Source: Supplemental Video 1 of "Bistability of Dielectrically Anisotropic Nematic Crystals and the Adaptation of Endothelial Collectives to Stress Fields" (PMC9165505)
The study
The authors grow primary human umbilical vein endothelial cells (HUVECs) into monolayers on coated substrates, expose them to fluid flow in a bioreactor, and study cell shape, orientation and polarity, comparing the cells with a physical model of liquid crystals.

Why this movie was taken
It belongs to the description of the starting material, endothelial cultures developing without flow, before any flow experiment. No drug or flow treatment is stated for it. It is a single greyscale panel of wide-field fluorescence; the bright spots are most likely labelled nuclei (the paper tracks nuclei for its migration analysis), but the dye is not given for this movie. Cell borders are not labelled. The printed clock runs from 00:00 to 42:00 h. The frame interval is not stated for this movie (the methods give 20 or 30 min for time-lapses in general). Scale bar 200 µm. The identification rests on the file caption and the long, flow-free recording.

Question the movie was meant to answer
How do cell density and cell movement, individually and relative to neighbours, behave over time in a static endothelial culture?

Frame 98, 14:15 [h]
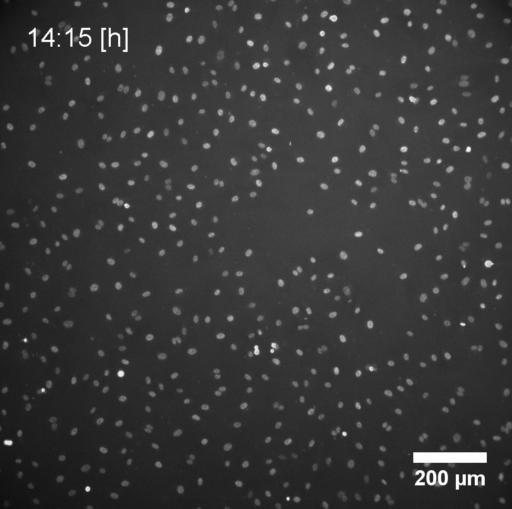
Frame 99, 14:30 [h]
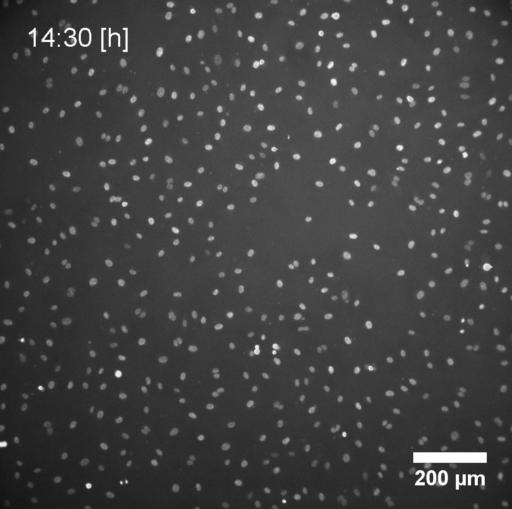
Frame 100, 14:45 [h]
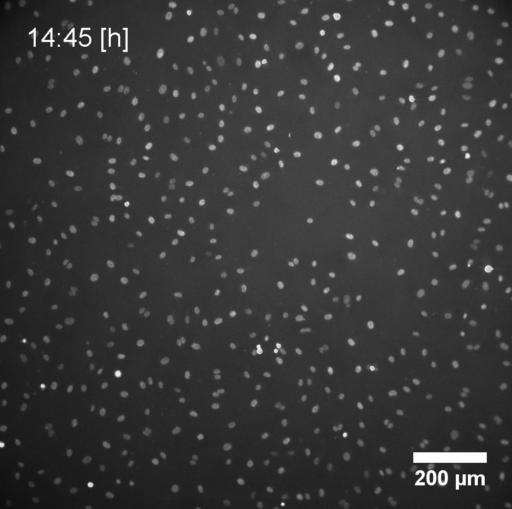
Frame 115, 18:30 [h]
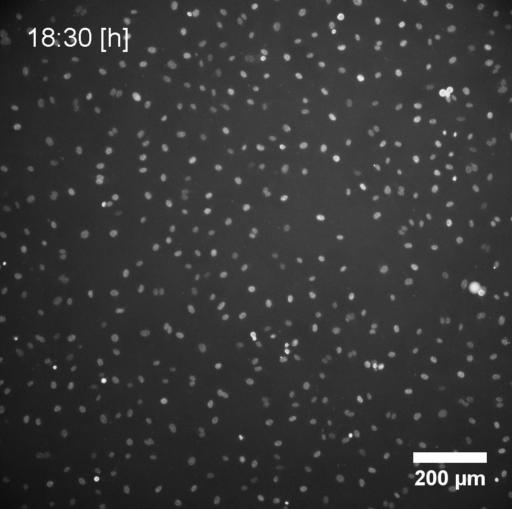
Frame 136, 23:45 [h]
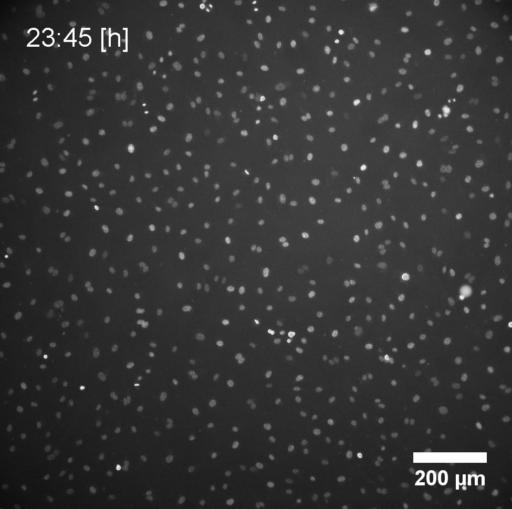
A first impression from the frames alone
A large diffuse sphere appears beside a long-lived bright body, in two similar sequences. Frames: at far right a compact bright body is present from about 10:45. By 16:45 a blurred disc about 30 µm wide, larger than ordinary nuclei, sits against it. The disc brightens by 18:00-20:15 and fades again by 25:00-26:15, while the small bright body stays attached. A second bright, ring-like body (22:45) gains a similar blurred disc by 26:15, which is bright by 27:30-28:00. A bright tailed body at upper right that turns large and round by 33:00 may be a third, weaker case. The notes suggested a cell settling from above, but no ordinary nucleus results. Inference: the disc may arise from the bright body itself, for example a ballooning dying cell or a giant bleb filling with dye or released DNA. The repeat, with a delay of several hours, hints at a staged process rather than chance debris.

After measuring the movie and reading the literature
Two dying endothelial cells gain brightening balloons
In a still culture of human vein cells, 2 of 20 long-lived bright bodies gained a round disc about 30 micrometres wide that brightened in place over hours, most likely a balloon of a dying cell taking up dye, while the other 18 showed no such disc.

The tests that would identify these discs, a membrane label, an impermeant dye, annexin V or a z-stack, cannot be run on this movie. The one test of generality that could be run came out against the first reader: of 20 bright bodies followed for at least four hours, 2 gained a disc and 18 did not. What follows is about those two.

In the first, a pale nucleus stable for hours is gone at 10:45 and a compact bright sphere lies about 32 micrometres away, with 1.7 times its signal. That they are the same nucleus is inferred. In the second the link is direct: a tracked nucleus condenses at about 21:30, again with a 1.7-fold gain. Shrinkage with brightening is the usual look of a dying nucleus (established knowledge), but death itself was not assayed.

After 4.0 h in one case and 3 to 3.5 h in the other, a faint disc becomes measurable against the body. A width measured without a model is already 25-29 micrometres at first sight. In the first case it reaches 31-32 while brightness rises from 11 to 188 grey levels, then it fades. In the second it stays at 28-31 while brightness rises from 9 to 90; later frames are confused by overlap with the body.

A cell settling into focus should shrink, and neither disc does. Yet both have their broadest edge in the first measurable frame, so a separate cell out of focus is not excluded. DNA leaving the body is unlikely to be the whole source: the first body loses about half its fitted signal, only near one-sixth of what the disc gains. But pixel values are display-limited, and in the second case a lobe of the body seems to enter or overlap the disc. A second nucleus also joins that body before the disc forms, leaving a neighbour's role open.

The best reading is a dying cell with one large balloon that slowly takes up dye or contents. Origin and filling are inferred. The proposed third case is an enlarging bright body without a filling disc. The field changes at 28:15 and cannot be matched.

The other five movies are DIC under flow and cannot test this. The paper does not report it: Figure S1 plots only density, velocity and correlation length, and Figure 1's static panels show shape and polarity. Ballooning in secondary necrosis is known (PMC5216131). What remains new is small: the timing and brightening of two discs in untreated HUVECs.

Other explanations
1. Separate cell settling or lying beside debris, about 0.17. For: the edge is broadest in the first measurable frame of each case, and discs are rare (2 of 20). Against: settling should shrink the disc, but its width stays constant or grows about 15-20% while amplitude rises tenfold or more; no drift-in, site empty before onset in A. Not excluded without z. 
2. Neighbour or phagocyte holding the body and then taking up stain, about 0.12. For: second nucleus joins B at frame 133. Against: no nuclear texture in the disc, which in A becomes far brighter than ordinary nuclei. 
3. DNA from the body as the main source, about 0.08. For: A's body falls from about 6,300 to 2,900 in fitted signal (frames 102-132), and B's disc gains a bright mass as its body loses a lobe. Against: A's disc reaches about 19,500, so the body's loss (about 3,400) is near one-sixth of it. Dye brightness per DNA may change, display values may not be linear and body values are near the ceiling, so this is weak evidence. 
4. Optical, illumination or splice artefact, about 0.03: neighbours unchanged, and B's onset has no background step.

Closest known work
NEAREST: PMC5216131 (opened at keyword passages): caspase-3 cleavage of DFNA5 takes apoptotic cells to secondary necrosis with membrane ballooning, shown by time-lapse. Same: apoptosis-like start, then ballooning. Differs: treated macrophages and 293T cells; no hours-long brightening of a balloon in a nuclear channel in the passages read. Left as new: only the timing and brightening of the discs in 2 untreated HUVEC cases. 
PMC4480731 (opened at passages): one large bubble per cell from the nucleus after UV/cold shock; nuclear EGFP and nucleoli enter it. Same: a single large bubble. Differs: faster, suppressed at 37 C, forms before PI and DAPI uptake. 
PMC10657445 (opened at passages): NINJ1 in membrane permeabilisation during secondary necrosis; molecular assays, not discs. 
Openings only: PMC11468280 (Hoechst live imaging and phototoxicity), PMC12401683 (NINJ1 on large apoptotic vesicles), PMC3206950 (chromatin in a cytoplasmic bleb).

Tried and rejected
General staged sequence: rejected, 2 of 20 tracks. Constant-size filling as an exact claim: narrowed, because A widens about 15-20% and both first-frame edges are broad. The earlier statement that the body keeps much of its signal is withdrawn: A's fitted body signal roughly halves. Census of large discs by size opening: no usable result; known cases not isolated, so discs away from bright bodies were not counted. First bright-body census: contaminated and truncated; replaced by a check, which recovers both known cases. First photometry of A used wrong coordinates (A part) and was redone; A values from frame 106 on in a check include the disc. First fit failed, redone; its frame-99 disc and A's body values from frame 146 on are unreliable. Registration across 153-154 failed. Cluster near (430,95) gains no separate filling disc.

